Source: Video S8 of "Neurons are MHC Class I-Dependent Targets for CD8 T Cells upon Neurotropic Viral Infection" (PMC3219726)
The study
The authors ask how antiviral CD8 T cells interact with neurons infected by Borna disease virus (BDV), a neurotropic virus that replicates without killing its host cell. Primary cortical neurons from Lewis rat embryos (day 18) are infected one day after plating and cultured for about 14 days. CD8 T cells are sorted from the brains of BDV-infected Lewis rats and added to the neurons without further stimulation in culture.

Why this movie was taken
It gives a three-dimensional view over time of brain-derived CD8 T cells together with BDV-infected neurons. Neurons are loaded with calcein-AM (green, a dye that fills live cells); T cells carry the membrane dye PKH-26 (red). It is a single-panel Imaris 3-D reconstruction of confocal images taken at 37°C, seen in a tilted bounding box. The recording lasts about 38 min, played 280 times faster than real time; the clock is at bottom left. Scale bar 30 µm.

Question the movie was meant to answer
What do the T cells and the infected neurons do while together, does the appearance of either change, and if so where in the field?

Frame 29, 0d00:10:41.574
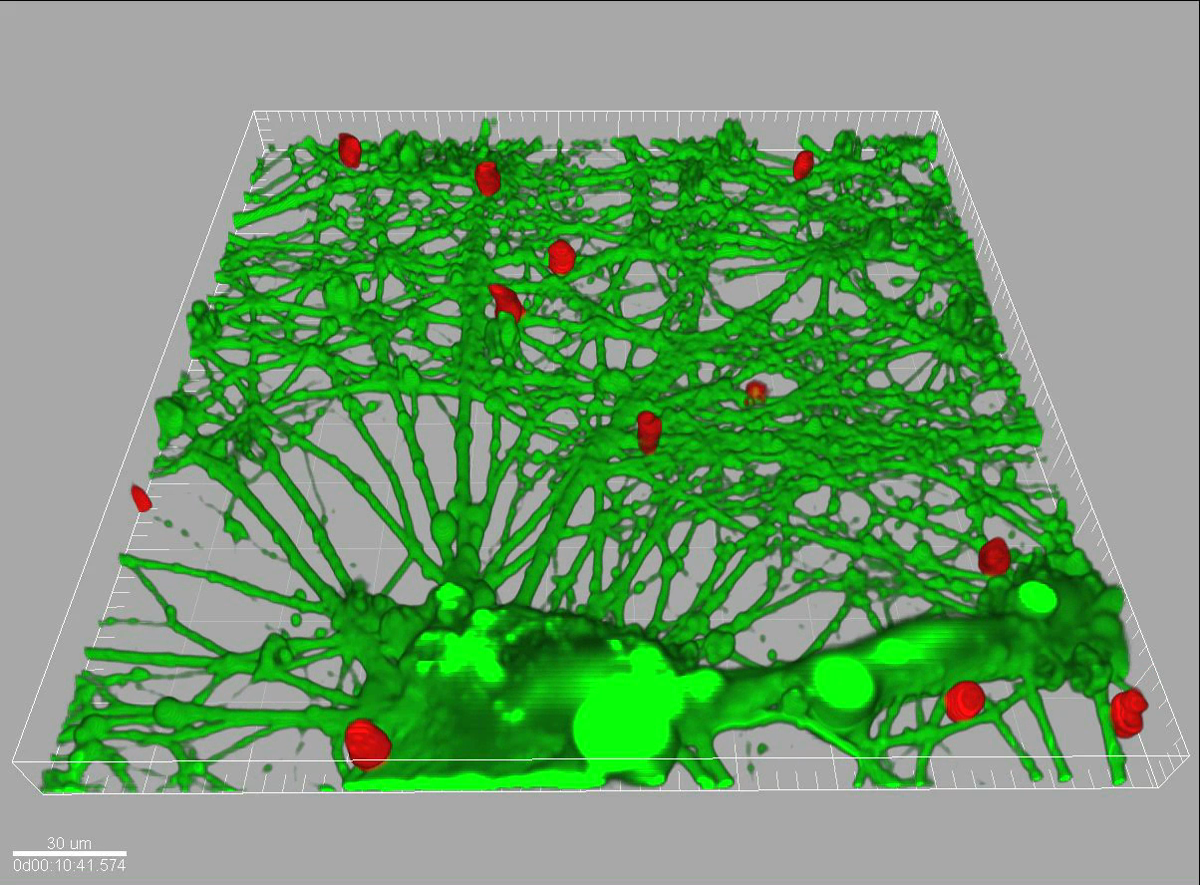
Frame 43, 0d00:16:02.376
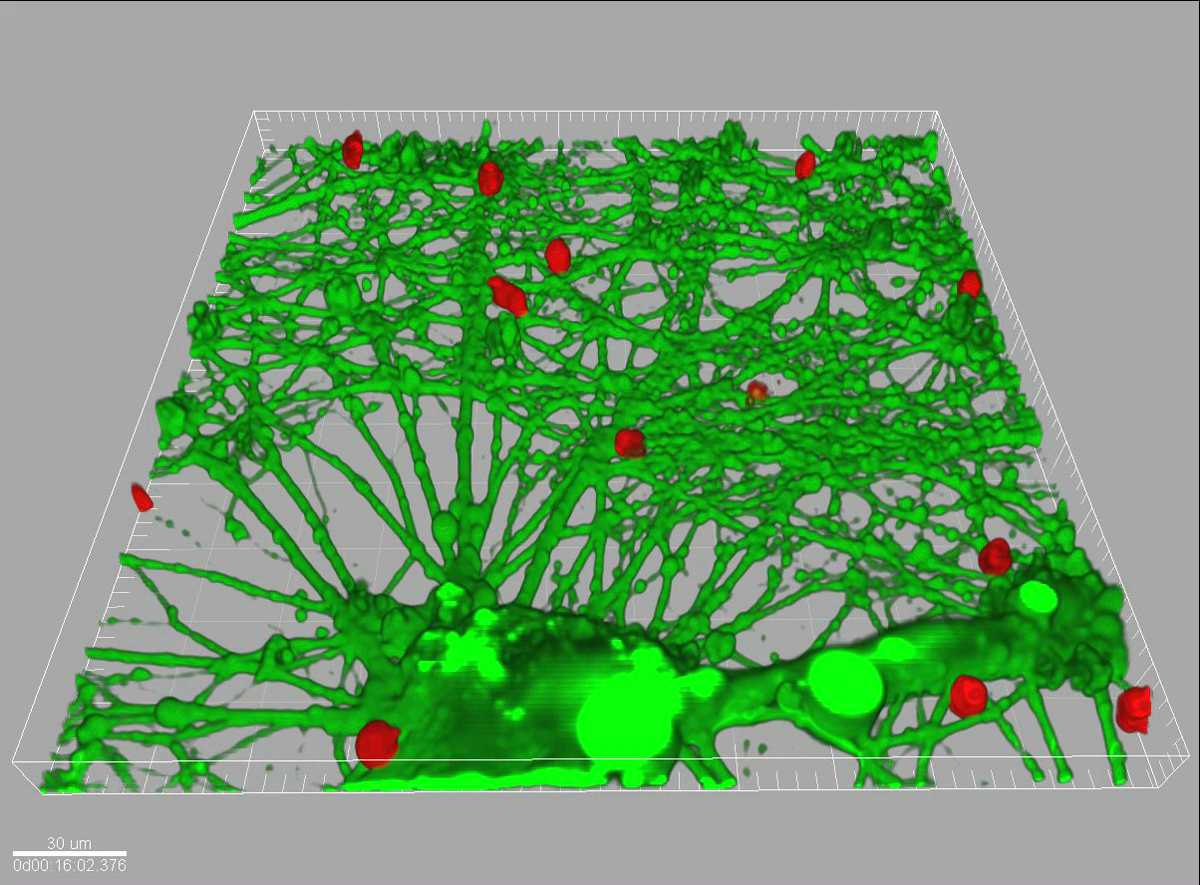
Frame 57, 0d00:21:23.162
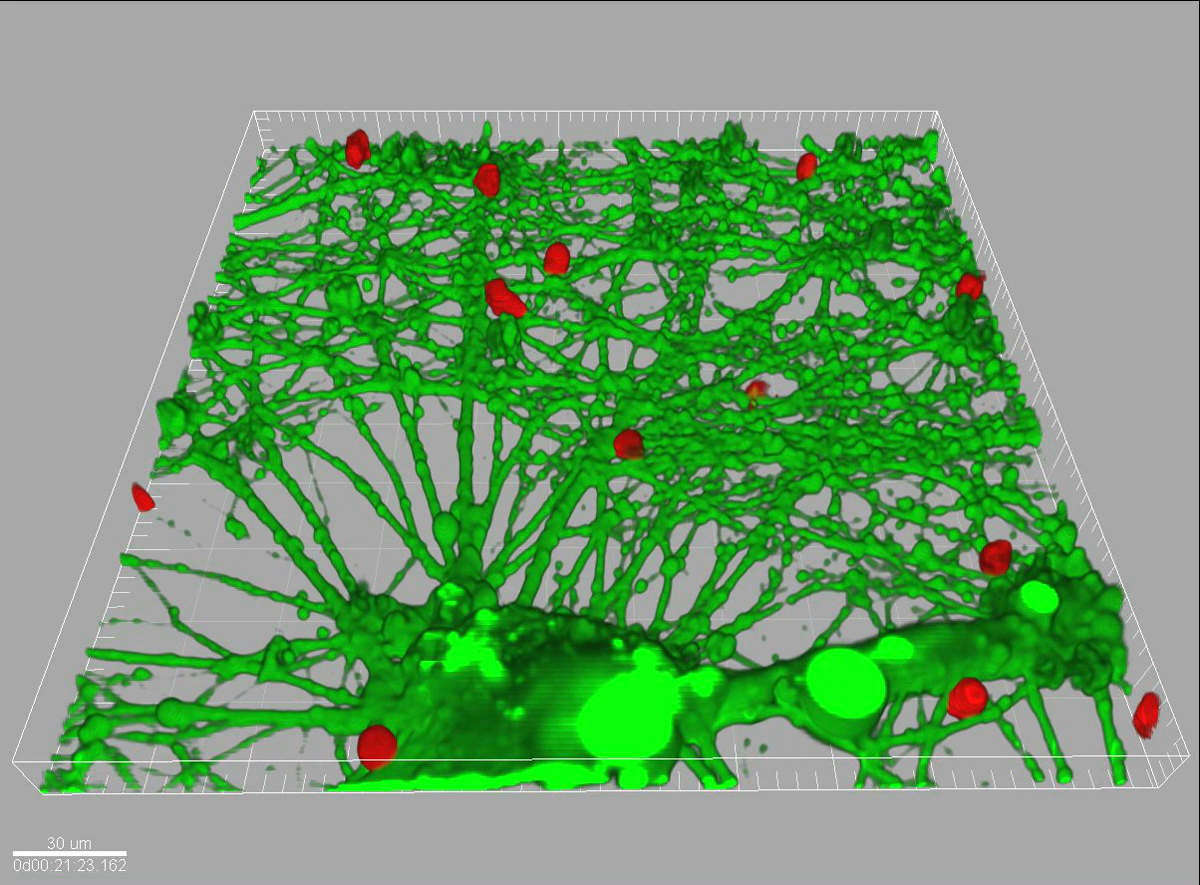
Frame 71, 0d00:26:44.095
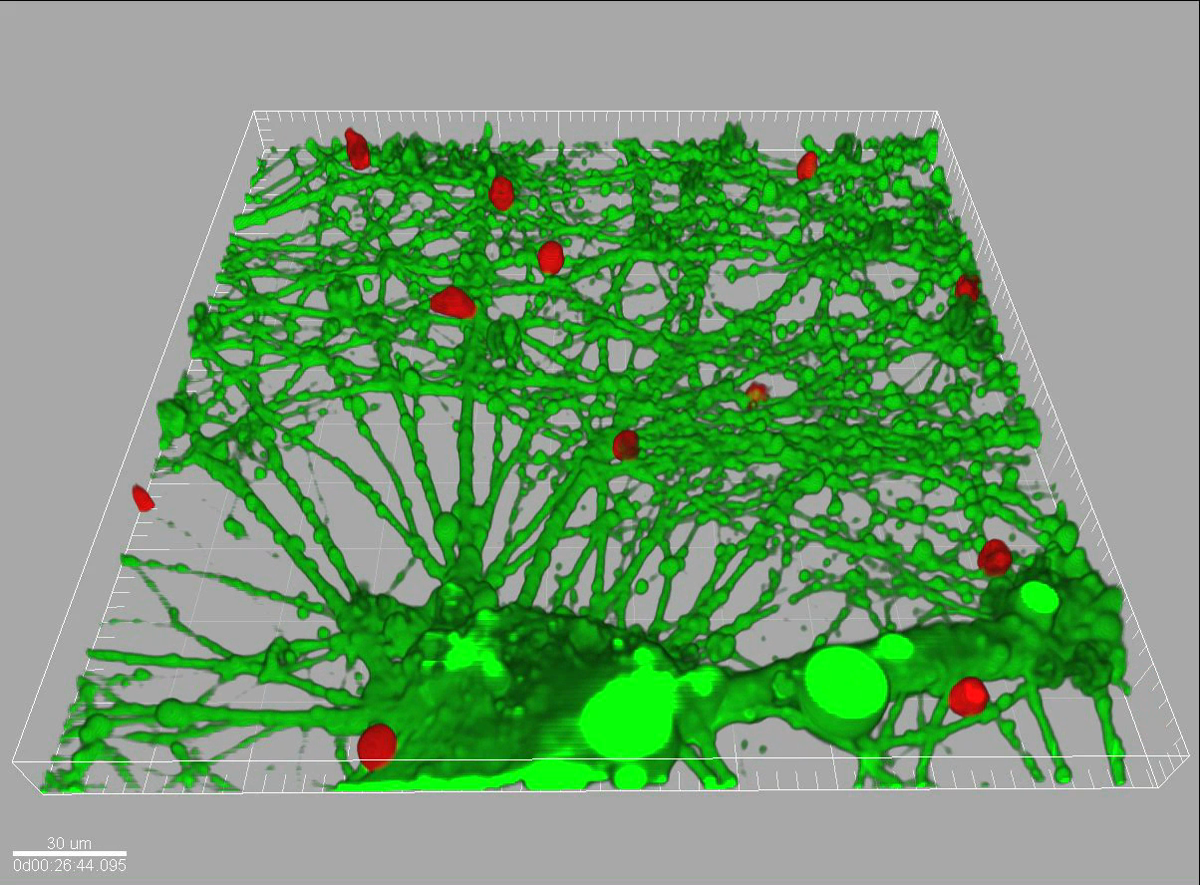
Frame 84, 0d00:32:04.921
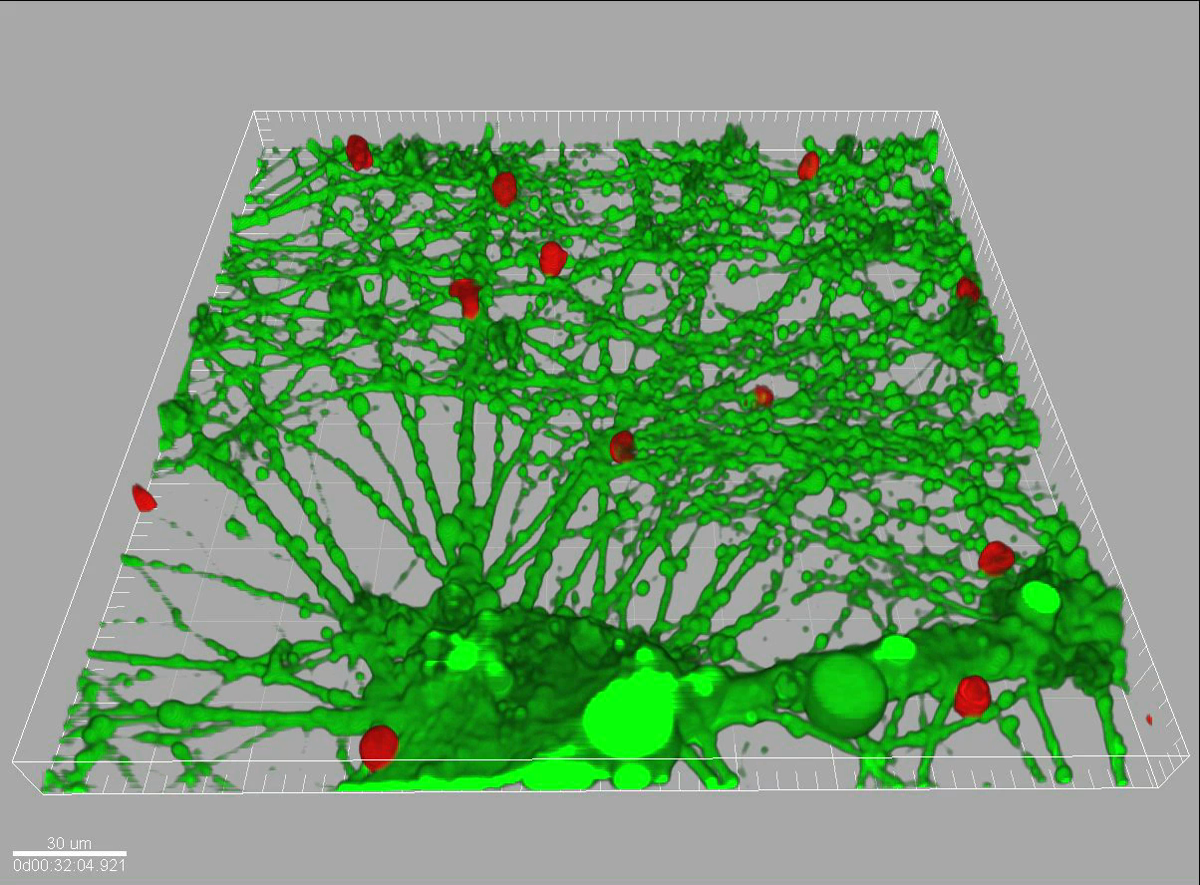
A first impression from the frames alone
Neurite beading spreads across the field and is not centred on T cells. Seen: nearly even strands become rows of varicosities with thinning links, first in the mesh (about 10–16 min) and later in the fan (about 21–27 min). Density is similar near and far from T cells, and most cell bodies stay bright. Established: beading can follow calcium overload, osmotic or tension change and microtubule loss. Inference: a few anchored T cells may act on the whole network through a diffusible product, or through glutamate or activity-driven calcium entry, rather than by killing the neurons they touch.

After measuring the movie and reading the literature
Neurite beading appears away from T cells
When brain T cells meet virus-infected neurons, the neurons' fine branches turn into strings of beads across the field rather than only where T cells sit, as the authors of the movie already state.

The test that would settle the cause, infected neurons imaged without T cells, is not among the movies or figures, and nor is any conditioned-medium, receptor-block or calcium experiment. What follows separates the beading, which is seen, from its carrier, which is untested.

The observation holds. At the start the calcein-filled network is smooth; by the end most neurites are strings of rounded swellings with thin or broken links. A blob score rises from 1.07 to 1.63 and outlines become more irregular in six of six regions. Beads also form in the other usable infected movie, S7, but not in the one non-infected movie, S6.

Nearness to T cells does not explain when a patch beads: no significant link in six of six analysis settings, with 13 T-cell positions. This is a modest test, because T cells are scattered and those outside the box are invisible.

Fading of the dye is part of the picture. Area lost from the surface (10.3%) far exceeds area gained (2.0%), and only one of five traced neurites clearly widened. Yet gained area rose six-fold, in 34 of 91 blocks, and raw confocal images show bright round dots. Real swelling and loss of signal occur together.

The interpretation is partly supported. The authors show that beading needs infection and falls when MHC I is masked, that bursting rises by half an hour, and that caspase activation is low at two hours and high at four. So T-cell recognition matters, and early beading precedes measured apoptosis. A diffusible product is plausible: activated CD8 T cells release glutamate, and added glutamate beads neurites reversibly within 30 minutes. But injury could equally run along a long neurite from a contact elsewhere. I give the diffusible or activity-driven carrier about 40% and conduction along neurites about 35%.

The main finding is in print: the authors write that beading occurs throughout the culture without noticeable proximity to T-cell contacts, and repeat it in this movie's legend. What the passages I read lack is the order of onset. Here the right half reaches half its change at a median 16.5 min and the left at 27.2 min; the trend held in five of six settings and survived correction for neurite caliber and mesh fill. It rests on one field, its p values ignore spatial correlation, and S7 showed no clear front. It is a lead only.

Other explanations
1. Calcein fading below a fixed surface threshold. For: lost area exceeds gained area about 5 to 1; only 1 of 5 traced neurites clearly widened. Against: gained area rises about six-fold, 34 of 91 blocks gain over 2%; raw confocal S7 shows rounded bright dots and Fig 4C shows positive residual dots. Bright-spot gain in S7 is 142 against 32 in S6, but S7 already scored 118 by frame 75 before most beading, so focus drift inflates that count. About 7% as the whole cause; it clearly contributes to link loss.
2. Light or handling stress in fragile infected neurons without T cells. For: that control is missing. Against: anti-MHC I reduces beading; non-infected neurons stay smooth, though they may simply be hardier. About 13%.
3. Injury conducted along neurites from contacts seen or outside the box. Not separable from diffusion here. About 35%.
4. Focus change. S6 wanders in focus and does not bead; S7 focus drifts too. S8 is a 3-D stack. Under 5%.
5. Right-first order caused by neurite caliber: not supported, half-time against caliber rho -0.05 and -0.02, and the trend survives correction. Dye loading, perspective or uneven T-cell arrival outside the box remain possible.

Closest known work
PMC3219726 (source, opened): the same finding, including no proximity to T cells. Left over: a distance measurement agreeing with it, and the right-first order in one field.
PMC3853237 (nearest other paper, opened in passages): activated CD8 T cells release glutamate; 30 min of glutamate beads 20.7% (100 uM) and 50.3% (1 mM) of neurons against 4.5%, reversibly. Same: beading within half an hour and a diffusible candidate. Differs: glutamate added directly, no virus.
PMC1850471 (could not be opened; known only as cited in PMC3853237): CD8 T cells contacting neurites cause cytoskeletal breaks with spheroids, i.e. a contact-local effect.
PMC10617772 (abstract opening only): CD8 T cells against a neuronal antigen injure axons; not a bead-spread test.

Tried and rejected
Counting detached green components: small, noisy counts (2 to 13 per region), not used. Laplacian sharpness followed focus, not beads. S6/S7 blob score: S7 rose 0.009 to 0.018, then 0.016 at a jump in the last frames; S6 moved 0.0175 to 0.022 with focus, higher than S7 in absolute terms, so only within-movie changes are usable. S7/S6 bright-spot gain: confounded by focus, see rivals. Width tracing: 1 of 5 clear widening. Far-edge and front-cluster tiles were left out of the timing tests because perspective and overlap spoil the measure; some far-edge tiles scored a fall (0.55-0.98).

